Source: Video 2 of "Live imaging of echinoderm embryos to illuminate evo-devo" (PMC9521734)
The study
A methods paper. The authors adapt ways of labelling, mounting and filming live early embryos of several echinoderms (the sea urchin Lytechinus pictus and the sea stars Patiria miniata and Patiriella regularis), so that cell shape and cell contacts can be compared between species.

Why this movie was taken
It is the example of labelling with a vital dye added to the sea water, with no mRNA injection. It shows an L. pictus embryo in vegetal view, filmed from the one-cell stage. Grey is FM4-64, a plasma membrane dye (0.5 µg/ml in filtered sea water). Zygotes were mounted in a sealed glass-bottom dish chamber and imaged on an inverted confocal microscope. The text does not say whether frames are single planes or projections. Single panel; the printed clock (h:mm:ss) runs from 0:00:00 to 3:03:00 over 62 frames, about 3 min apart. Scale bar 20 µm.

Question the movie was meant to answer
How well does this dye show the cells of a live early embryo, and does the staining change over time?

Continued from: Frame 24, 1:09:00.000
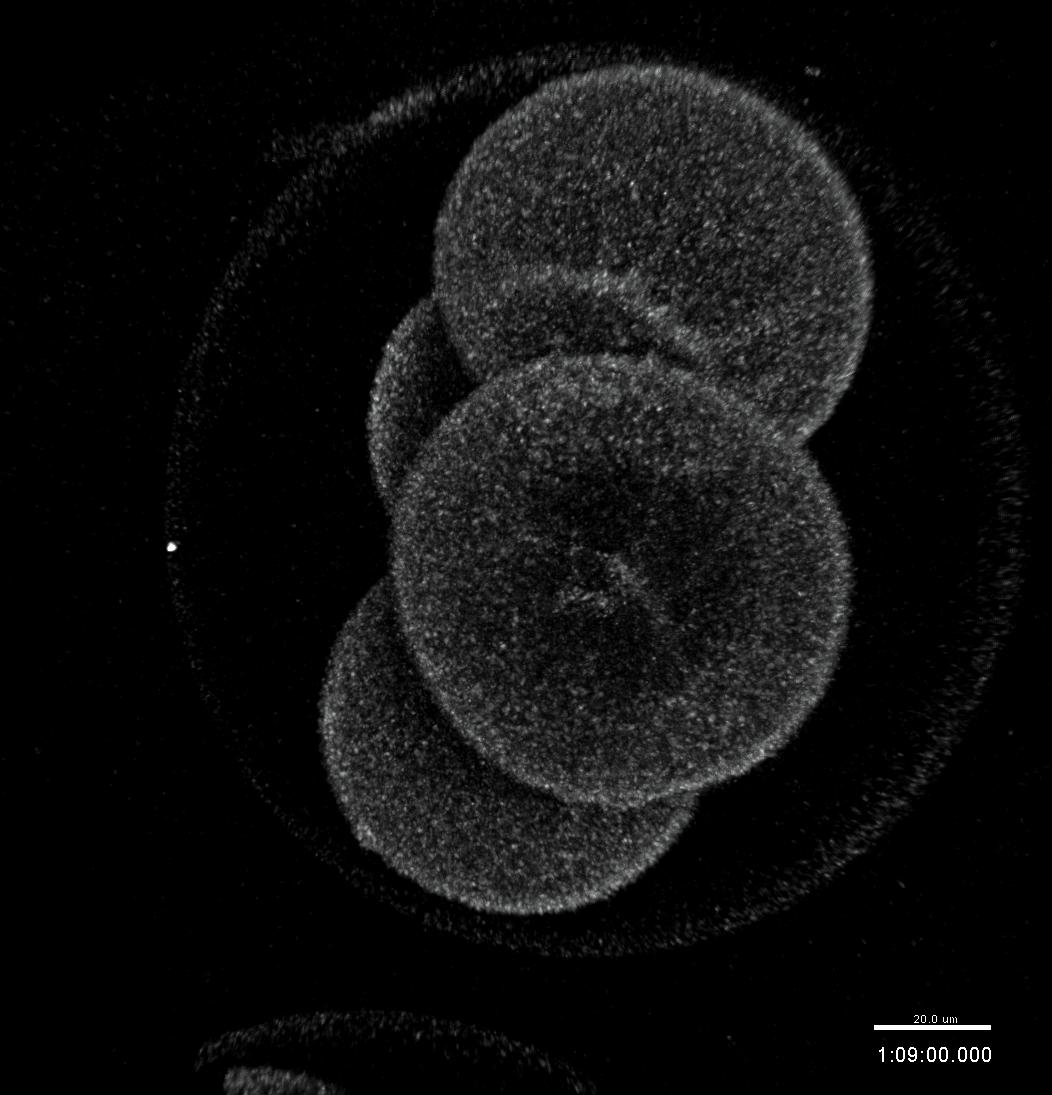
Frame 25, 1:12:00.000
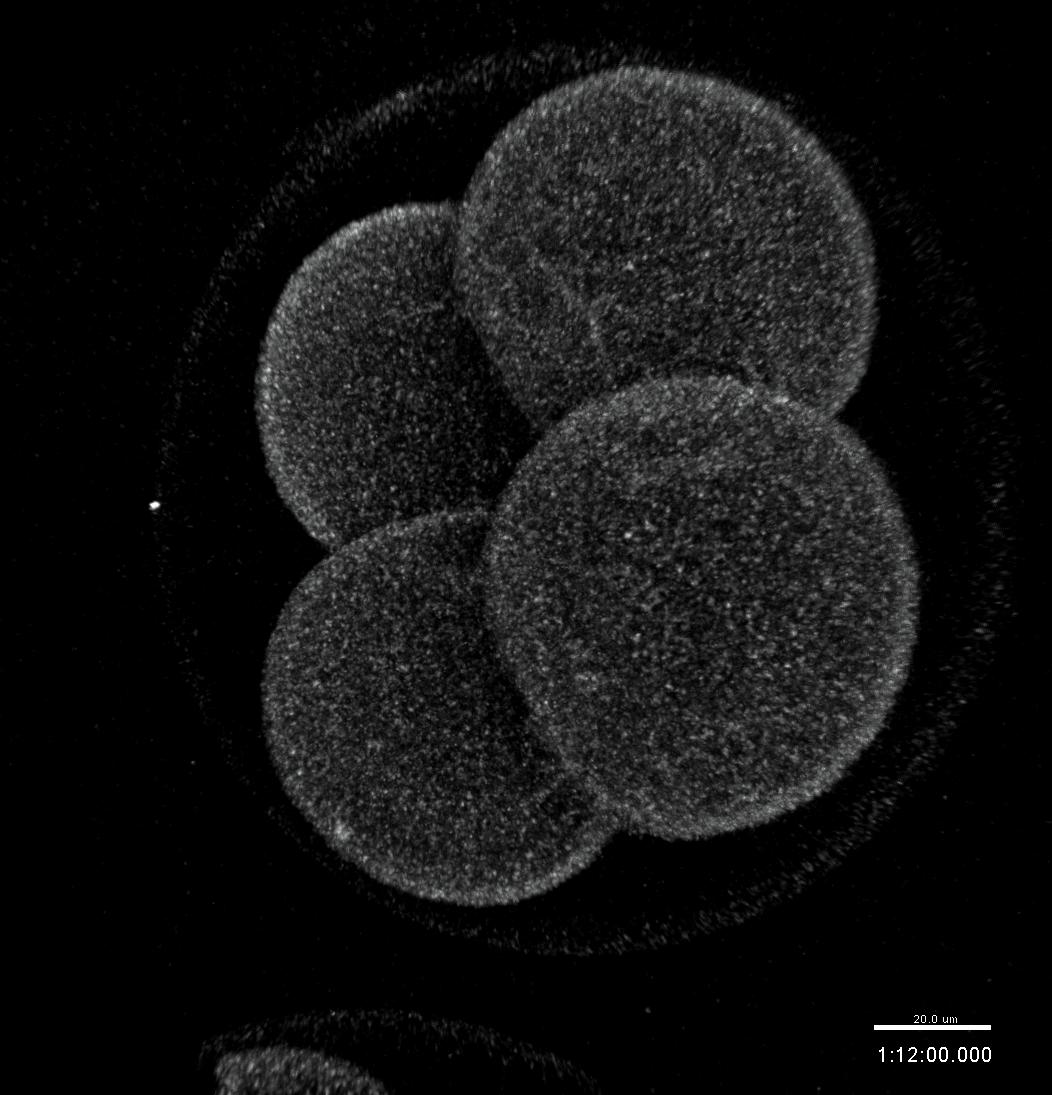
The four-cell embryo probably keeps rolling inside its envelope, with no new furrow. The nearest blastomere shifts about 15 µm one way while the deeper pair swings roughly 10 and 19 µm farther out on the opposite side. One cell of the near pair moves only about 2 µm, so the axis may pass near it, though its partners could also be settling against each other. The envelope moves only slightly.

All four sisters now form a rough square with overlapping edges. Because both early cleavages normally contain the animal-vegetal axis, this suggests the embryo is turning one pole toward the objective, but FM4-64 cannot say which pole. The near cells remain about 71–79 µm across, with no sign of third cleavage.

The central flecks mostly disappear instead of travelling with the nearest cell, favouring hidden contacts behind it over folds in its own surface. Faint streaks where cells overlap also fit edges seen through a neighbour. FM4-64 shows outer rims better than contacts, perhaps because of depth or limited dye access.

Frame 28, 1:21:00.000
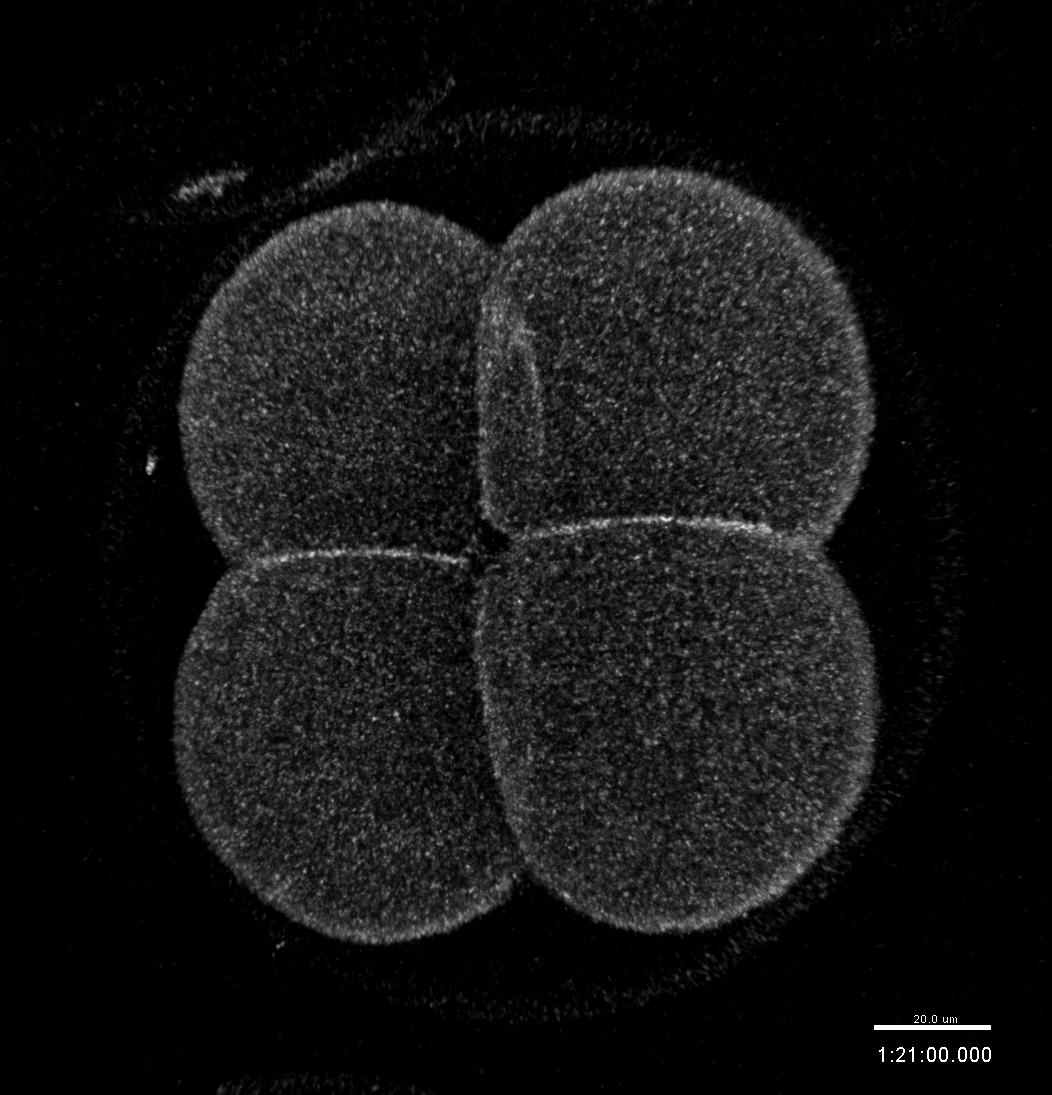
The four blastomeres now lie in a nearly flat square and press more broadly against each other, still without third cleavage. The roll continues until one embryonic axis probably points toward the objective; FM4-64 cannot say which pole. The embryo's outline goes from about 113 × 143 µm to 120 × 132 µm. The nearer pair's shared edge changes from a strong arc to a gentle curve about 50 µm long. Turning alone could flatten that edge, but spreading adhesion probably contributes: sea urchin blastomeres typically relax from mitotic rounding and flatten together in interphase.

Bright boundaries appear within the far pair by 1:15 and the near pair by 1:18, where two membranes are now seen edge-on. This corrects my earlier suggestion of limited dye access: FM4-64 reaches these contacts, and viewing angle hid them. The boundary between the pairs remains a faint double edge about 10 µm apart, so it probably still tilts. A small dark gap where all four cells meet may be early blastocoel space. The late 16 µm shift carries the envelope too, so it isn't cell movement.

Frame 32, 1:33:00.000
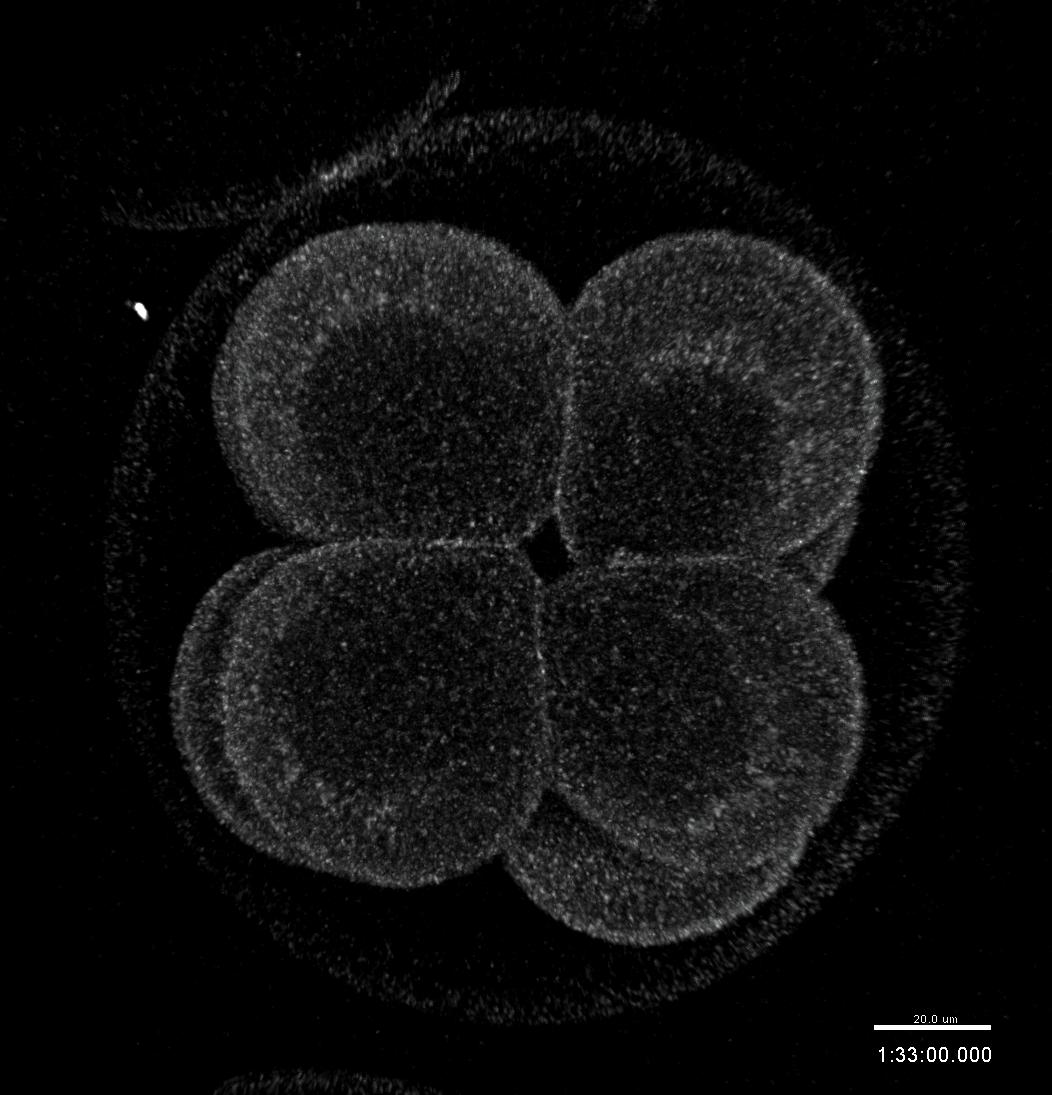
The embryo enters third cleavage and reaches about eight cells. By 1:27 the blastomeres have rounded up again and the nearer pair overlaps the far pair more, as expected if mitotic rounding loosens contacts, though renewed tilting could add to this. By 1:30 offset double outlines appear, and by 1:33 four near cells sit over at least three protruding deeper ones. The near cells are about 54–60 µm across, against the 59–60 µm expected from halving a 75 µm cell.

No furrow is seen edge-on, so cytokinesis is inferred. That fits a third division perpendicular to the animal-vegetal axis, with sisters stacked in depth, and supports the view along that axis. The interval since second cleavage is about 27 minutes, and the cells remain roughly synchronous.

The central gap opens to about 8 × 11 µm, strengthening the case for early blastocoel space. FM4-64 outlines the near contacts only thinly. The dim centres in the near cells could be clear cytoplasm, or depth effects around the contact with the sister below. Which pole faces us should become clear if micromeres form at fourth cleavage.

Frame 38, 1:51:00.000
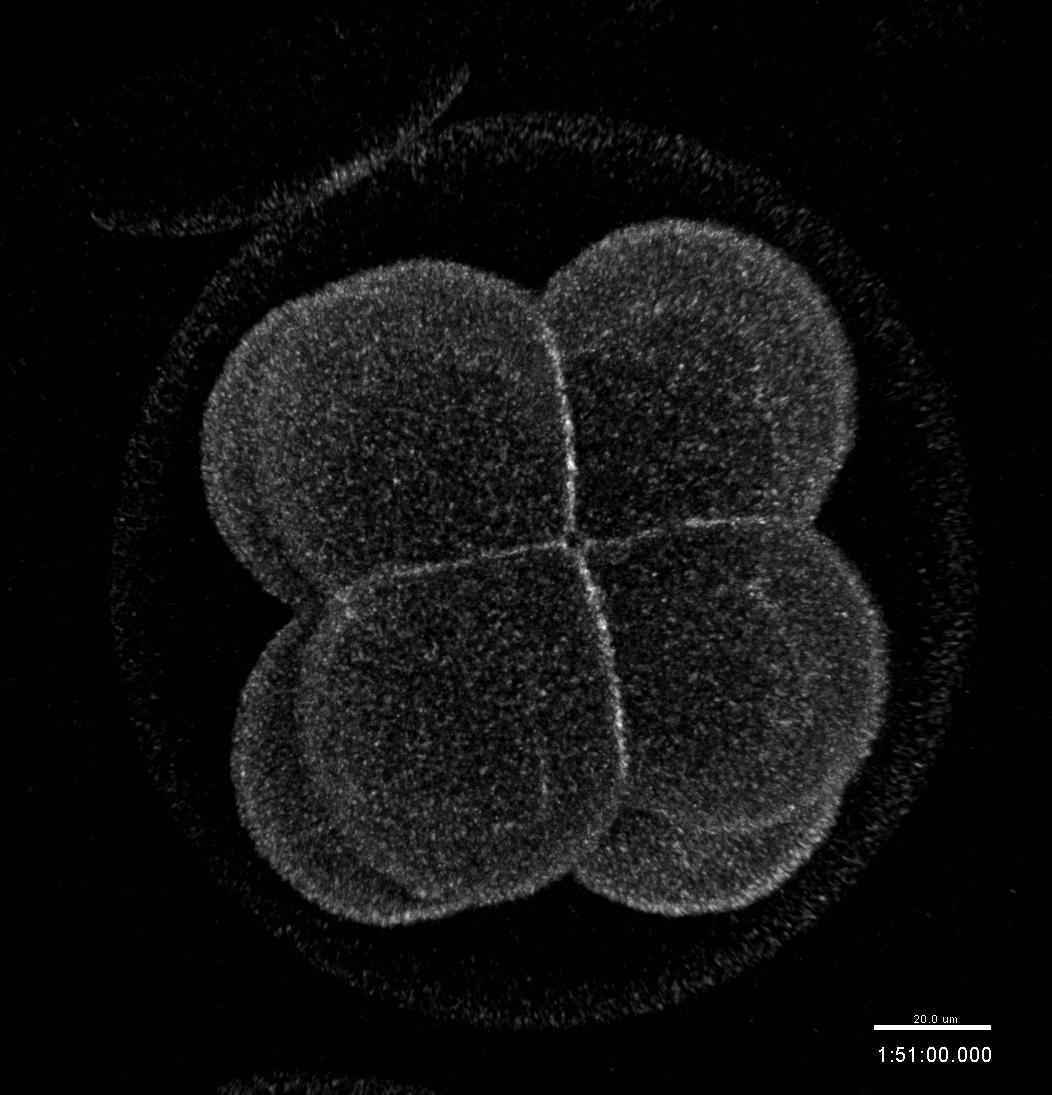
The eight-cell embryo tightens up between divisions. The four near blastomeres flatten against each other, and their contacts lengthen from about 33–36 to 38–40 µm. The central gap shrinks steadily and is nearly shut by 1:42, with only a dark speck left at 1:51. This repeats the loosening and tightening of the last cycle, so interphase spreading of adhesion and cortical relaxation is probably the cause. The cells may be sealing the polar end of a blastocoel that persists, hidden, beneath them.

The deeper tier shows farther to one side by 1:36, through tilt or sisters settling; later the upper pair's outlines nearly merge. From about 1:45 the embryo turns slightly, by roughly 6–8°, inside its still envelope.

FM4-64 now marks the contacts more strongly than the outer rim, partly because each holds two membranes seen edge-on. The dim centres fade abruptly by 1:36 as the tiers shift, favouring a depth effect over clear cytoplasm. No micromeres have appeared 18 minutes after third cleavage, which fits the earlier intervals of about half an hour.

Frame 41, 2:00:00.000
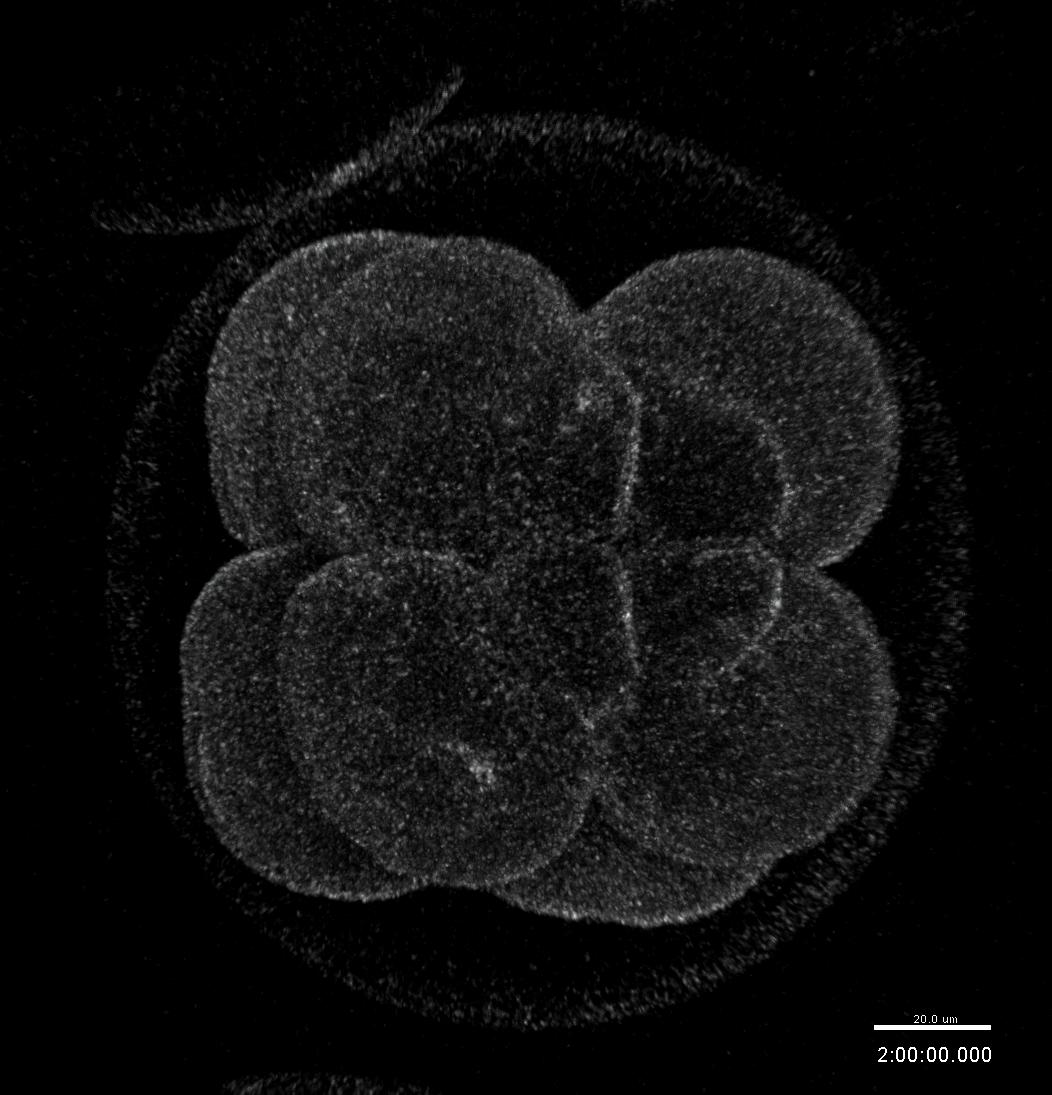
The vegetal blastomeres divide unequally at fourth cleavage, producing micromeres and settling which pole faces us: it is vegetal. By 1:57 the four near cells loosen, their contacts weaken and the central gap reopens slightly, as before the previous cleavage. By 2:00 small cells about 25 µm across cluster around the pole. Three are clear; the fourth, beside a broad macromere, is less completely outlined. Each holds roughly a tenth of its parent's volume, and the interval since third cleavage is again about 27–30 minutes.

In other sea urchins, the vegetal cortex draws one spindle pole close through AGS/Pins and Gαi, so the furrow forms off-centre [PMC6706577]; the spindles are unseen here. Micromeres later signal to their neighbours and divide unequally again, their large daughters making the larval skeleton and their small ones becoming primordial germ cells [PMC6706577].

FM4-64 shows the new boundaries well, but not whether the deeper animal cells have divided, so I can't confirm sixteen cells. A punctate patch brightening in one near cell could be a hidden contact or gathered membrane.

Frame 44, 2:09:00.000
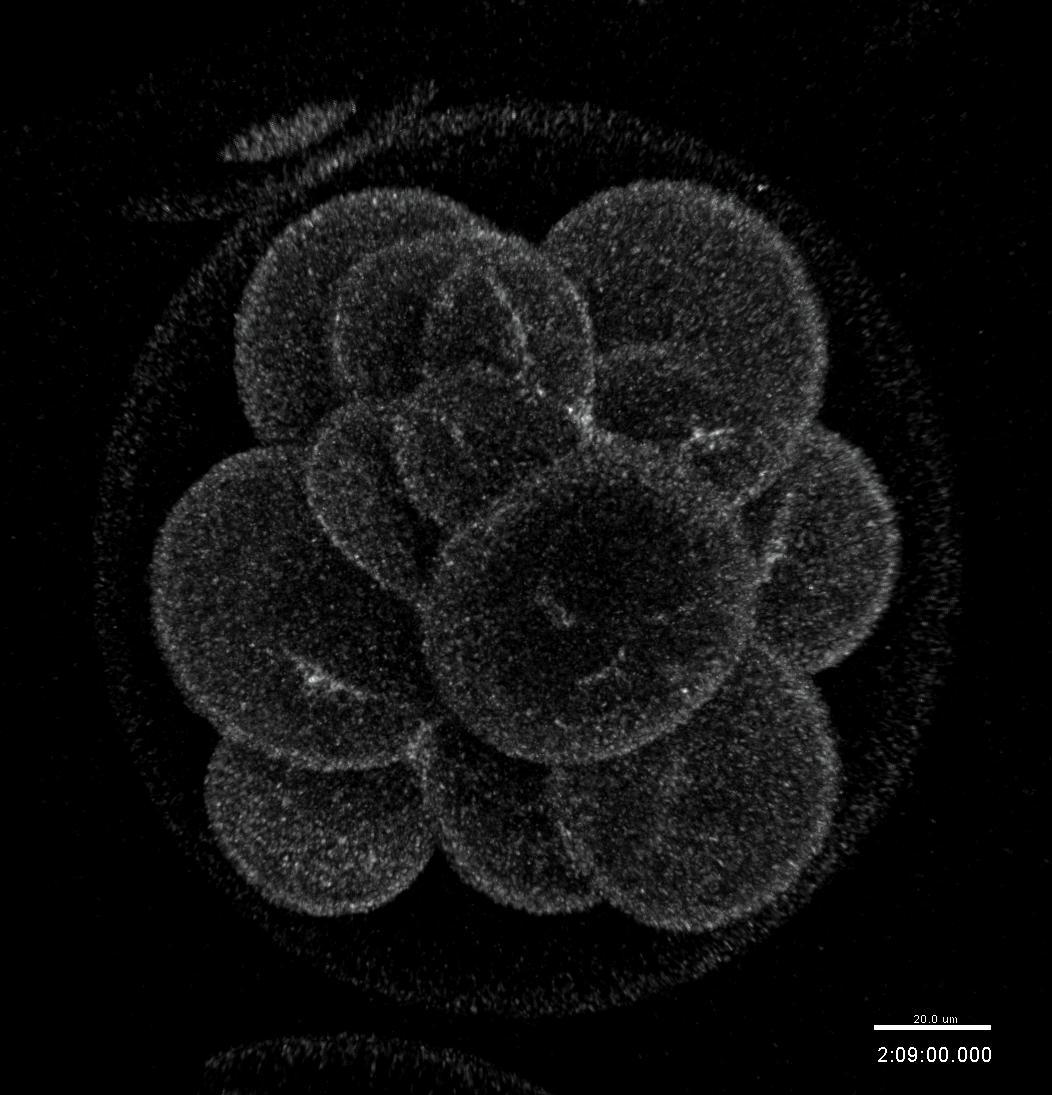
The embryo completes fourth cleavage and then rolls inside its envelope, carrying the vegetal pole off-centre. The four micromeres stay clustered while shifting about 35 µm, mostly by 2:06. Mesomeres emerge on the opposite side, which fits a turn better than micromere migration. The envelope barely moves. As after second cleavage, rounding daughters probably upset the embryo's balance.

The revealed animal cells are about 40–48 µm across, near the 47 µm expected if a 59 µm cell halves equally. They appear by 2:03, so both tiers probably divided almost together. About twelve outlines are traceable: four micromeres, four macromeres and at least four mesomeres. Sixteen cells are therefore likely, with the rest hidden.

The now fuller micromere profiles measure about 28–31 µm, nearer an eighth of the parent's volume than my earlier tenth. The macromeres look rounded and loosely joined, without obvious interphase flattening yet. FM4-64 flecks persisting within macromere outlines are probably hidden contacts, though gathered membrane remains possible.

